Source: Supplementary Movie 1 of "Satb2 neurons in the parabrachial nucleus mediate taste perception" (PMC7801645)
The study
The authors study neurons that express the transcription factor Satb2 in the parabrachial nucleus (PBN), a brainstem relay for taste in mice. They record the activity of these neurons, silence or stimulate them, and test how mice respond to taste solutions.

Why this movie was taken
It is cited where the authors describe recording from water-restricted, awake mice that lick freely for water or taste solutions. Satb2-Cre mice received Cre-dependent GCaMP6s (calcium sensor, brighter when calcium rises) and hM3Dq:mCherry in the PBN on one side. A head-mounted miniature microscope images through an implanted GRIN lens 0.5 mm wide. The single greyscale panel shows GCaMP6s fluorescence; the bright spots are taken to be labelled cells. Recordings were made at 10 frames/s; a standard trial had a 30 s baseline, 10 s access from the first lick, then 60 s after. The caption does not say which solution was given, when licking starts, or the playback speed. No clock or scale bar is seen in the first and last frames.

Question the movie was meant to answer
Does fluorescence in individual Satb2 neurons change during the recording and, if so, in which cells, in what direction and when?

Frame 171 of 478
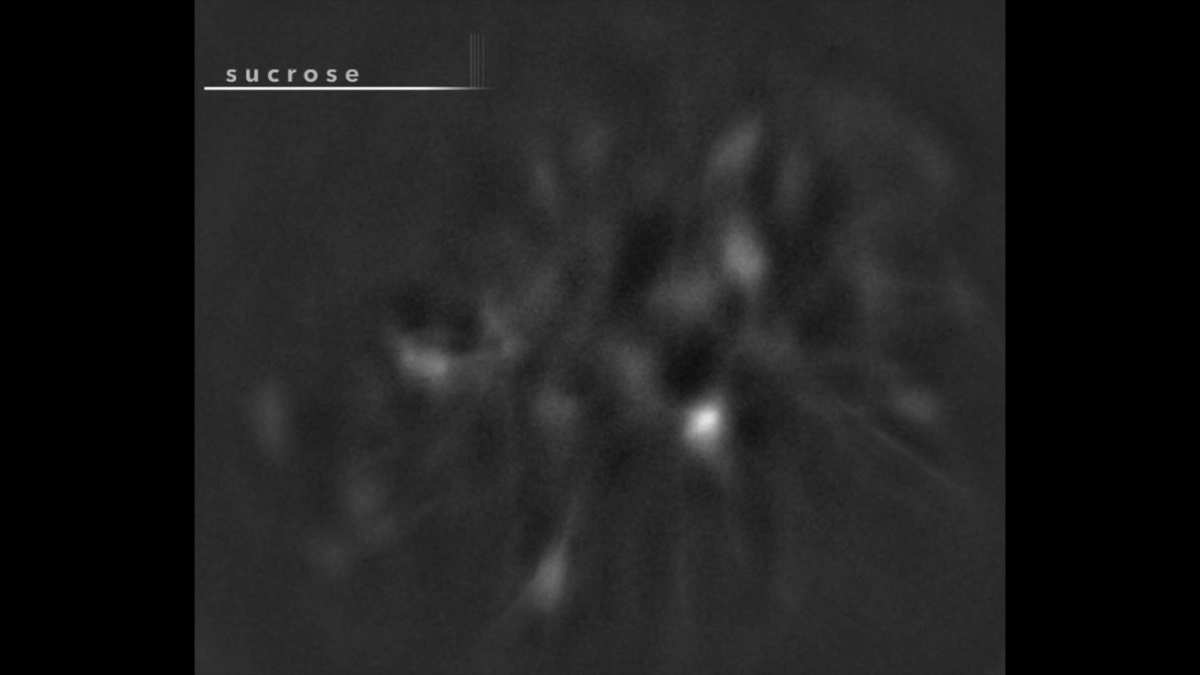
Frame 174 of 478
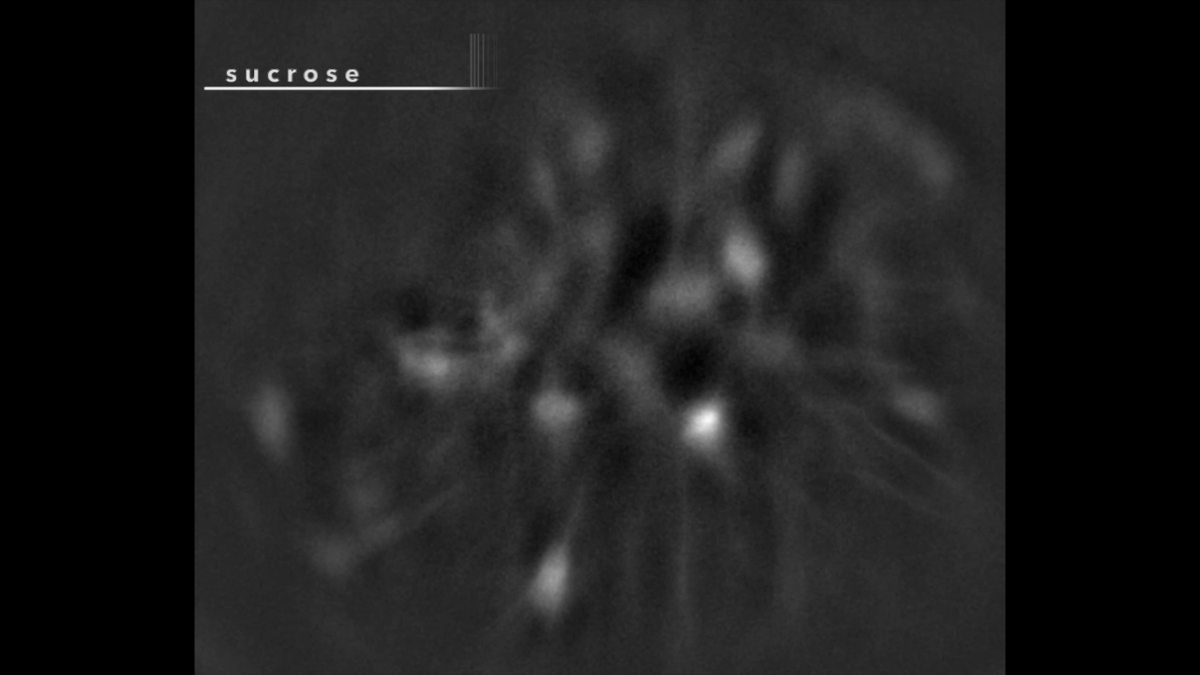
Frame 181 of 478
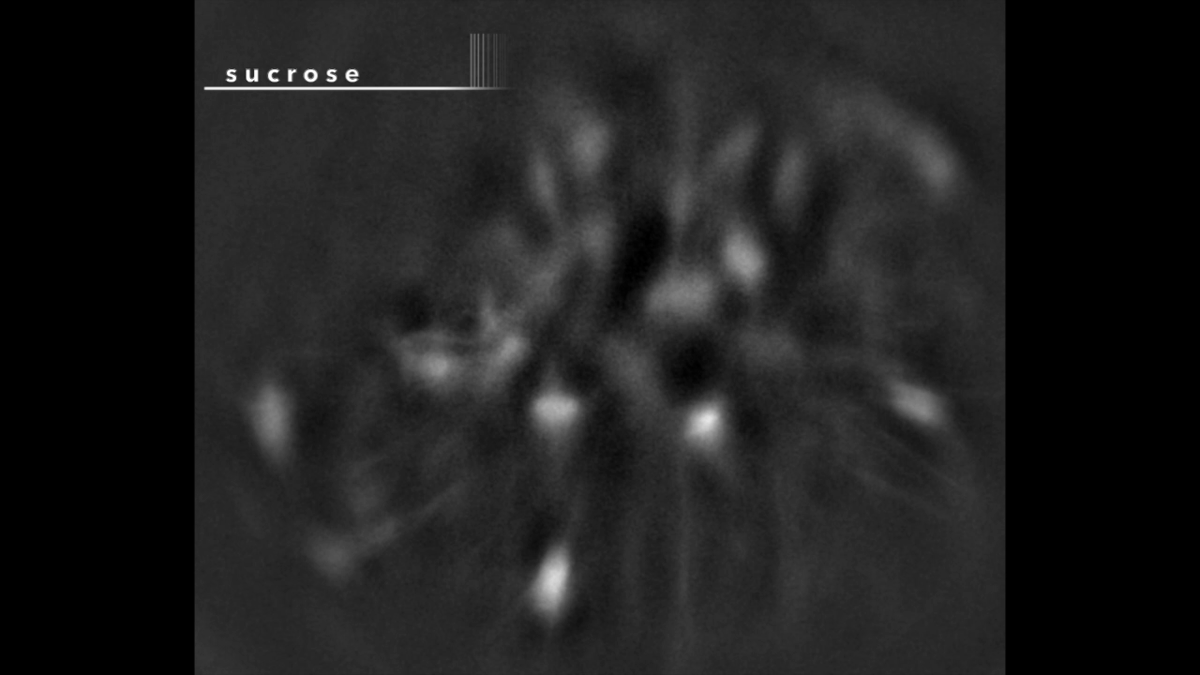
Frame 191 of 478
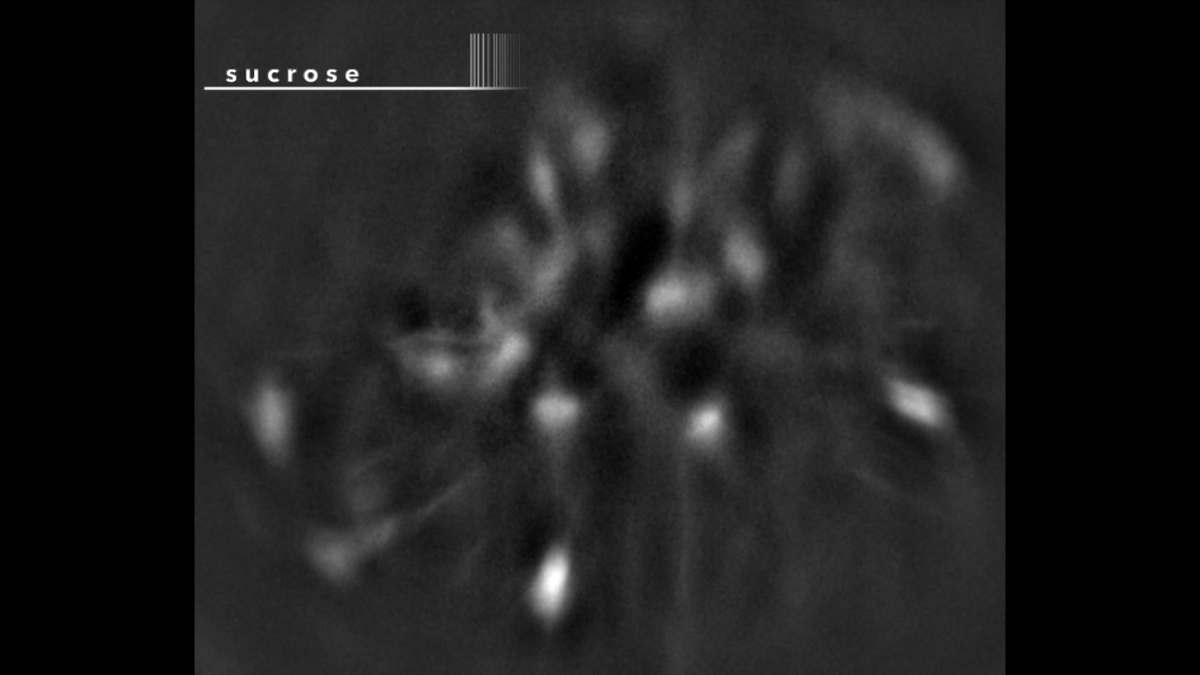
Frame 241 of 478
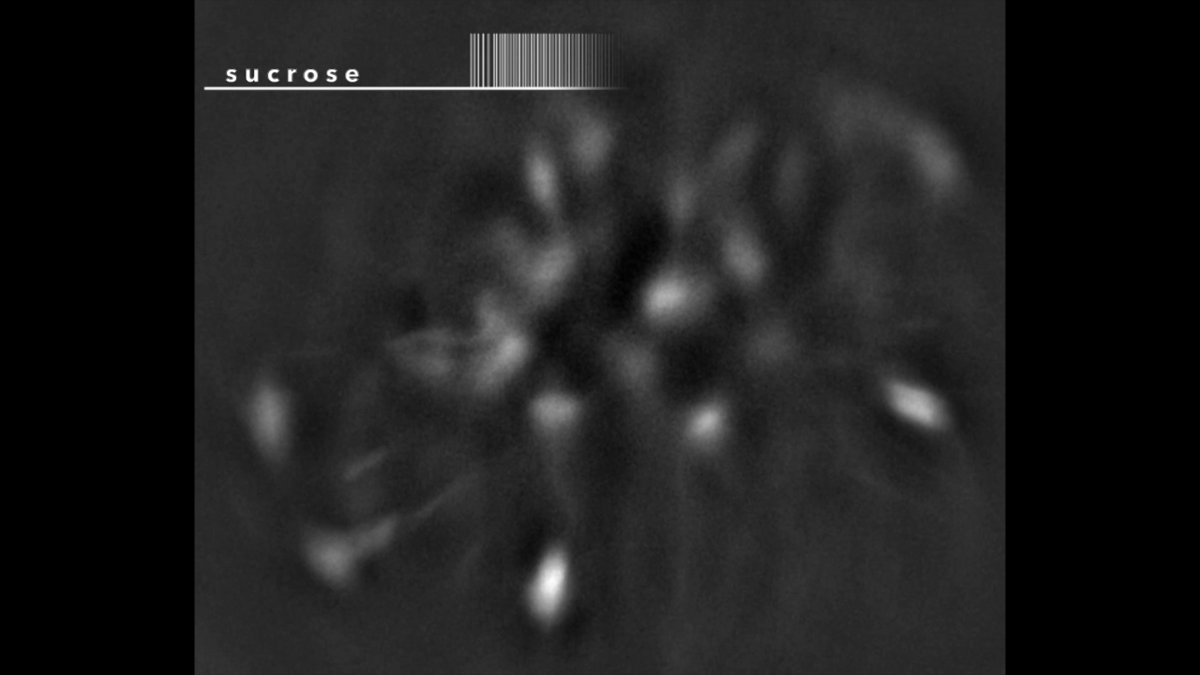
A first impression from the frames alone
Calcium passes from early, fading neurons to later, sustained neurons within one lick bout. Seen: the first leader, the upper soma beside the centre and the elongated upper soma peak by about frames 171-178, then dim. The bottom, far lateral, inner clustered, slender and central somata climb through frames 178-200 and stay bright. Neighbours take opposite directions while positions barely change. Inference: a genetically defined taste population often treated as one class may contain onset-type and sustained or integrating neurons. Different input strength, first fluid contact or touch could give the same order.

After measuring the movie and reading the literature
Taste neurons switch on at different speeds
In one recording of a thirsty mouse licking sugar water, 4 of 15 measured spots of one genetically defined taste population light up at once and partly fade while 6 of 15 climb about a second later, a kind of difference already known for brainstem taste neurons and visible in the paper's own plots.

The decisive test, whether cells keep their order over repeated sucrose trials, cannot be run: there is one trial of one mouse. What follows describes that trial.

When licking starts, the imaged Satb2 cells do not brighten together. Four of 15 spots reach half-peak by frames 169-171, top out by 173-176 and, by 205-220, have slipped to 60-72% of their early maximum. Six of 15 reach half-peak only at 179-185 and remain high. Five lie between, including the bottom cell, which the first reader called late. The pattern is graded, and early cells remain lit, so calcium does not 'pass' from one group to another. Late cells also decline: at 240-260 they hold 73-91% of their own peak, against 39-61% for early ones.

The order survives smaller ROIs, local background subtraction and a joint fit that includes halos. Clipping and sideways movement are too small to make it. Halo deepening may exaggerate the fading of the two upper cells.

Cause is untested. Input of differing speed and adaptation is the likeliest account (about 60%). Two measurements weigh against it. Slow-rising spots tend to decay slowly too (rho 0.52, p 0.048), as sensor kinetics would predict, although far lateral and lower-left rise late and fall promptly. And the change from sparse to dense licking falls near the late half-rises; three of six late spots fit the lick marks slightly better than a constant input, three the reverse.

Fixed onset and sustained types are not supported. Fig. 2a seems to show the same field. The leader, ringed magenta, has falling responses to five stimuli, and the far lateral cell, ringed teal, plateaus to several, which suggests some stability. But teal is fast to bitter, and the two golden-ringed cells, whose traces are flat or negative to saccharin and in one case fast and falling to salt, are strongly and more slowly excited here. The match is mine, by position.

The paper gives a pooled latency to peak of 1.5 s and plots mixed shapes in Fig. 2b-d, without discussing sequence; Supplementary Figs 3 and 4 show averages only. The nearest paper opened, PMC3790754, already reports that parabrachial taste time courses depend on stimulus and neuron type, sucrose rising slowly on average. PMC12632507 divides another labelled parabrachial population by timing. What is left as new is seeing such heterogeneity at once in Satb2 cells during one sucrose bout: a known kind of finding.

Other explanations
1. Lick pattern or volume build-up (about 20%). First licks are sparse, dense from about frames 179-184, near late half-rises (179-185). Test: leaky integrator driven by lick marks or by a constant step from the first lick. Of 6 late spots, 3 fit licks marginally better (central 0.989 v 0.986, slender 0.986 v 0.975, lower-left 0.995 v 0.990) and 3 fit step better (inner, inner-upper, far lateral, by 0.003-0.009): undecided. All 4 early and all 5 intermediate spots fit the step better. Early step fits are only 0.74-0.92, as a leaky step cannot fade. Lick marks were undercountable and the cursor edge is soft.
2. Calcium or sensor kinetics differing by cell (about 15%). For: half-rise and off-time correlate (0.52, p 0.048); central and inner-upper are slow both ways (half of bout level at 345, 350). Against: far lateral and lower-left rise late but fall by 311 and 317, like the leader (310). My earlier off-time comparison (9 v 48 frames) is withdrawn; the leader had mostly decayed before its starting point. Kinetics alone would not give early fading.
3. Background filtering, halo, motion or focus (about 5% for the main order). For: halos exist and may exaggerate fading of the upper pair; axial movement cannot be excluded in 2D. Against: tests in checks.
4. Touch or temperature: paper reports 2 cells responding to an empty bottle and no significant temperature effect, though a reviewer doubted the touch and thermal tests. Timing was not examined there.

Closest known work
NEAREST, PMC3790754 (opened): rat parabrachial single units, anaesthetised. Time course varies with stimulus and neuron type; electrolytes phasic, sucrose slowly incrementing on average; neuron group x time significant for sucrose. Same: onset and phasic/tonic differences among PBN taste cells. Left as new: simultaneous calcium imaging of one genetically labelled population in a licking mouse, in one trial.
PMC12632507 (opened by passages): PBN CGRP neurons; 23% ramp with licking (50% of peak at 5.5 s), others respond slowly to aversive visceral cues. Same: timing differences inside a labelled PBN population. Differs: cell type, timescale.
PMC7801645 (source, opened).
PMC4968845 (abstract only): awake rat NTS/PbN tuning changes over days; a caution against fixed classes.
PMC7243197 (abstract only): compares PBN response duration and location among taste groups.

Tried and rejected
Rejected as sole cause of the order: lateral motion, ROI size, neighbour halo, saturation, background change, response size, distance from leader. Rejected: two discrete classes. Undecided: lick-train versus step drive for the late cells. Low-pass of the leader fits late spots (R2 0.98-0.99, tau 12-25 frames, delay 1-7) but leaky step fits are similar, so it says nothing about cell-to-cell flow. Withdrawn: off-time comparison from a check. No inter-frame noise correlation, so playback rate remains inferred. A check's script returned nothing; rerun as a check. Fig. 2b was read by eye, not digitised. Searches found no paper on temporal classes of Satb2 neurons.

